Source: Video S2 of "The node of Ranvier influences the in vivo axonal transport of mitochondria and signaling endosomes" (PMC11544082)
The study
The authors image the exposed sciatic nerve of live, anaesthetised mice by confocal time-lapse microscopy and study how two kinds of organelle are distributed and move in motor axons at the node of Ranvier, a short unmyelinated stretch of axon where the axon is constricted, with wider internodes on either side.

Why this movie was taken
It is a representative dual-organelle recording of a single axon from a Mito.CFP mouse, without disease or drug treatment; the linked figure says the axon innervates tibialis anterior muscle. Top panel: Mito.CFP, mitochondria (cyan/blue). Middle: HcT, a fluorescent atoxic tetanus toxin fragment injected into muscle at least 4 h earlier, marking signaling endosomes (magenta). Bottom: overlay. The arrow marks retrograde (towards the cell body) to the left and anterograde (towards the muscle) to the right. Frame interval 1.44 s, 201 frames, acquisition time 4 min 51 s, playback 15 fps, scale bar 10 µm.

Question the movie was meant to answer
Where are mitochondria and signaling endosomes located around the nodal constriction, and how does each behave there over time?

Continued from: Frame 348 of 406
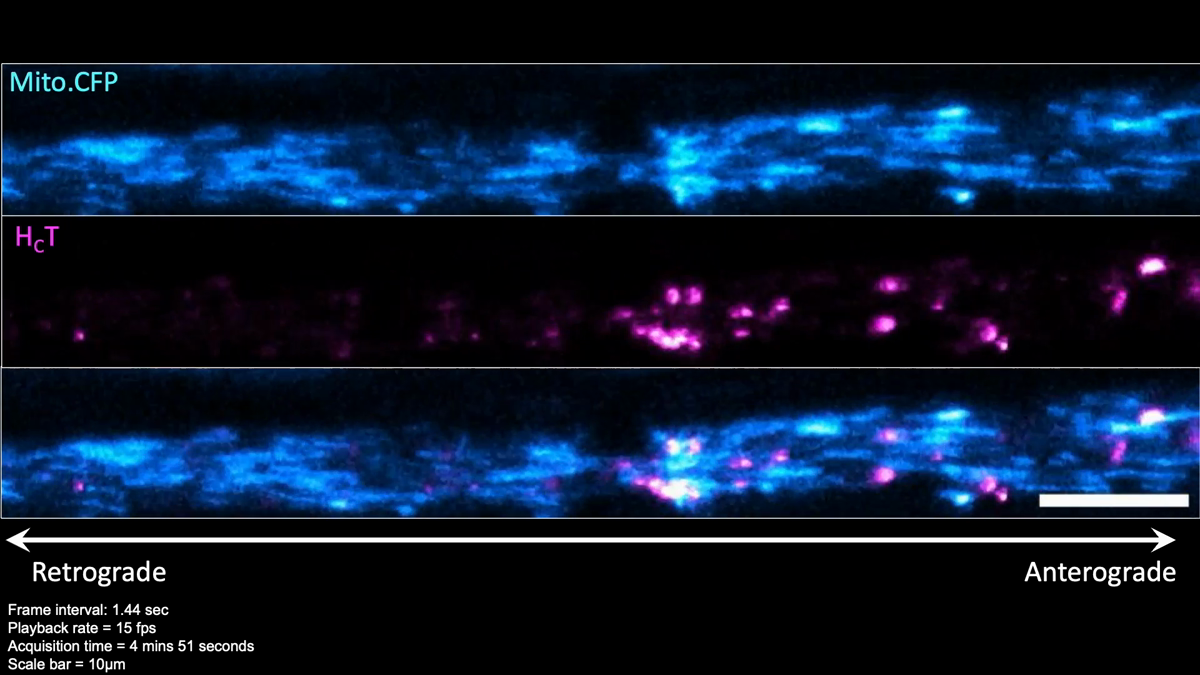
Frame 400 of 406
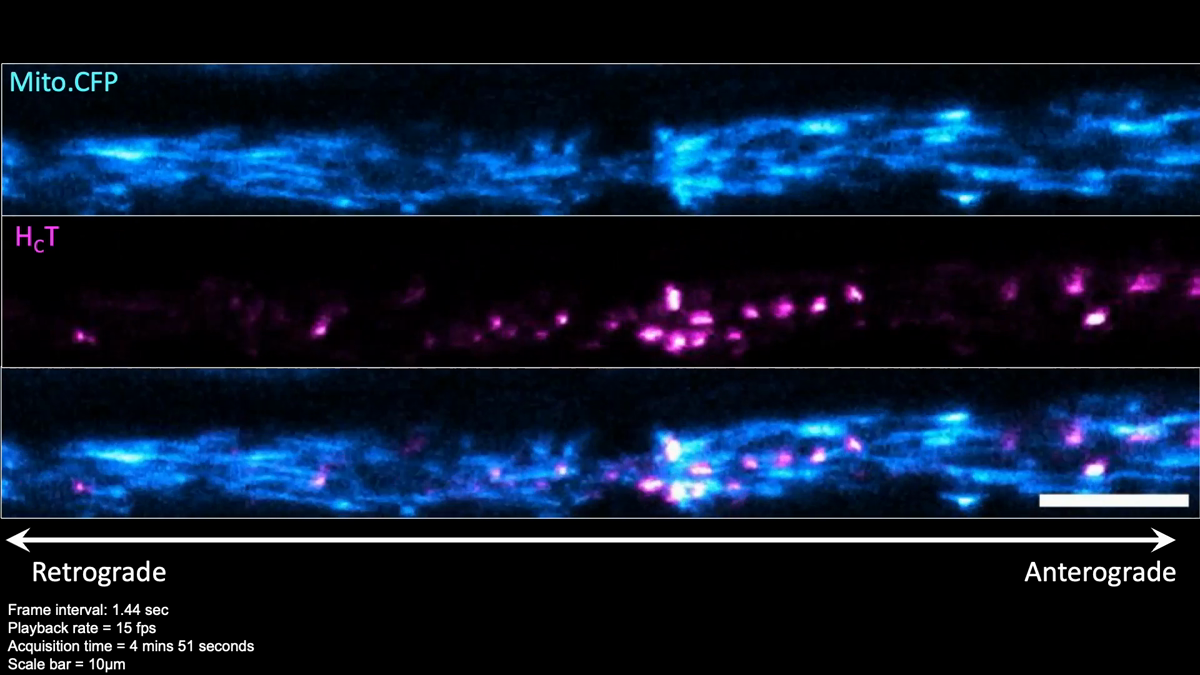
The node now takes in part of the muscle-side wave while its output recovers, so endosomes are delayed here but not trapped. Within about 12 s the leading endosomes have largely left the internode approach and the mouth cluster becomes brighter and more compact, probably because they joined it. About 6 s later, endosomes appear beyond the neck and run toward the cell body, seemingly rising from about 1.3 to 1.9 µm/s. They may be older cargo, since identities are lost in the crowd. The endosome about 33 µm out stays parked as others come alongside.

More arrivals form a spaced file 6–14 µm before the neck. One about 20 µm out probably creeps at 0.2 µm/s, then 0.3–0.5, while signal about 28 µm out holds its place for some 30 s, so stopping places also exist well away from the node.

Mitochondria still crowd the muscle-side edge. A thin profile extends from the cell-body side until a strand spans the whole neck at about 13 s, and a short one then stands in the neck's cell-body half for about 7 s; whether it passes on is unclear. Across the recording, then, the constriction collects moving endosomes beside a mostly parked mitochondrial population, a few members of which travel and cross.

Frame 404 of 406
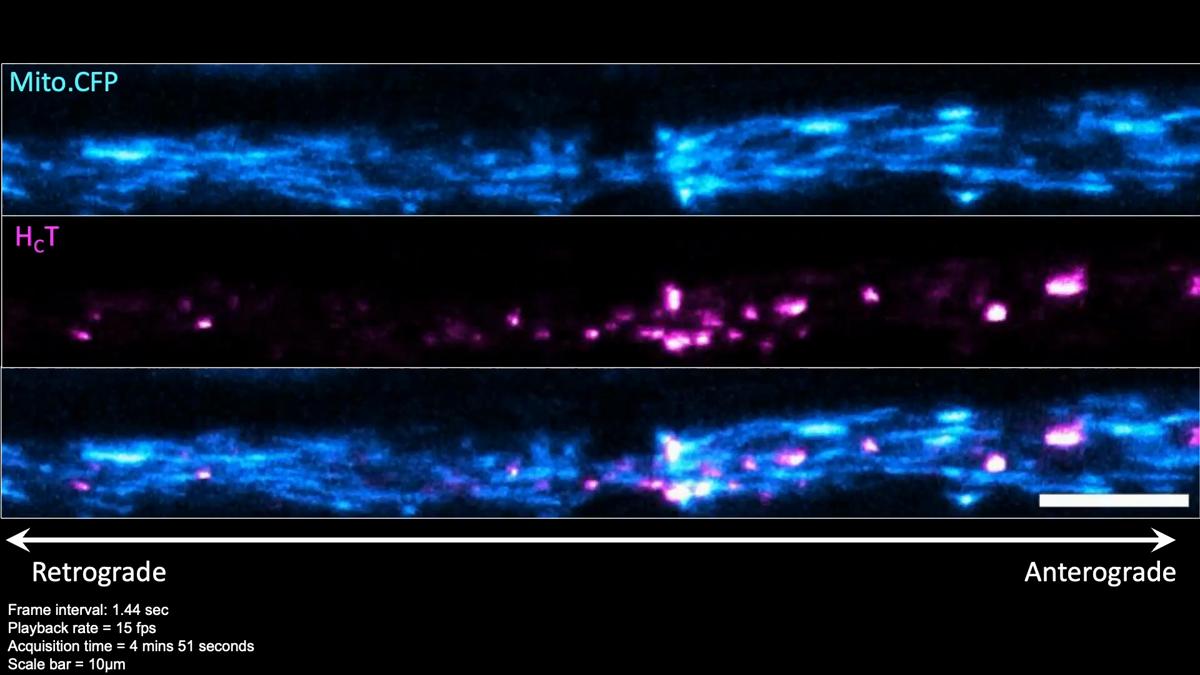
Fast runs and near-standstill coexist along this axon over about 3 s, so motor engagement probably differs from one endosome to the next. On the cell-body side, one endosome runs from about 18 to 26 µm beyond the node at a steady 2.6 µm/s, while the one 33 µm out stays parked. Another, just past the exit, speeds up from about 0.8 to 1.4 µm/s as a further punctum reaches the exit behind it, and the neck side of the mouth cluster dims, so the cluster is probably releasing cargo.

On the muscle side, a bright endosome covers nearly 7 µm, slowing from about 2.7 to 1.8 µm/s. The signal at 28 µm brightens, probably because an arrival joins it. Nearer the node, the 6 and 9 µm stopping places stay occupied, and another endosome closes on the outer one at 0.6 µm/s. A punctum about 13 µm out shifts some 1 µm toward the muscle, either a brief reversal or a replacement.

Mitochondria show no clear displacement, but 3 s is too short to reveal movement at the few tenths of a µm/s seen earlier.

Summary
Signaling endosomes carry HcT from muscle terminals toward the cell body, probably on dynein, and must pass the narrow node between wider internodes. Throughout the 291 s recording they alternated runs of about 1–2.7 µm/s with creeping and long stalls. A cluster at the muscle-side mouth persisted from the start, fluctuating as arrivals apparently joined it and others entered the neck. A place inside the neck was occupied for most of the recording, as were stopping places about 6 and 9 µm short of it. Bursts ran on beyond the node at about 41–65 s and 174–212 s, while the internode stretch approaching it was nearly empty at about 149 s. The densest muscle-side wave entered at about 232–249 s; its leaders probably joined the mouth cluster within the next 12 s, and output had recovered by about 286 s. The node therefore delayed cargo without blocking it. Most mitochondria kept their places, packed in both internodes and densest at the muscle-side mouth, but a minority moved in both directions at about 0.2–0.7 µm/s. One crossed the neck toward the muscle at about 17–28 s and another at about 175–201 s, with probable further crossings at about 103–129 s and 223–243 s.

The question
The movie answers this for one axon. Mitochondria crowd the muscle-side edge of the constriction and are sparse within it, while endosomes cluster at the same edge, string into the neck and are fewer just beyond it (frames 1, 92, 192, 348, 404). Endosomes move mainly toward the cell body, pausing on both sides and inside the neck; one ran about 7 µm toward the muscle, then parked 20 µm out for some 90 s before restarting toward the cell body. Mitochondria are mostly parked but run both ways in the internodes, and the passages through the neck that could be followed went toward the muscle. This agrees with resting mouse nerve, where most mitochondria are stationary and the moving ones average about 0.3 µm/s (PMC3876979). Less certain are passages through the crowded mouth, where identities are lost, and how many mitochondria move, since dense packing hides them. One axon cannot show how general this is, and the cause of pausing remains untested.

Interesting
1. Endosomes repeatedly stopped about 6 and 9 µm before the neck (frames 92, 192, 348, 404), and others about 3, 20 and 33 µm beyond it, the last for over 200 s. Local microtubule ends, crowding or altered dynein engagement could create such sites. The repetition is convincing; the cause is unknown. Single-endosome tracking, followed by electron microscopy of the same node, could test this.

2. Endosomes came in waves and left in pulses. Supply may reflect grouped release from terminals or another node upstream, and pulsed output may reflect coordinated release from the node. I am confident that traffic was uneven, but not that release was coordinated. Longer recordings of successive nodes, with photoactivated endosomes, could separate these from chance.

3. The persistent endosome cluster coincides with the densest mitochondria, and mitochondria entering from the other side merge with the same edge. Mitochondria might obstruct endosomes or supply local ATP, or both organelles might respond to the same geometry. Coincidence is clear, contact and causation are not. Photoactivating single mitochondria would show whether those that cross stop at this edge; super-resolution imaging and displacing mitochondria locally could test the rest.

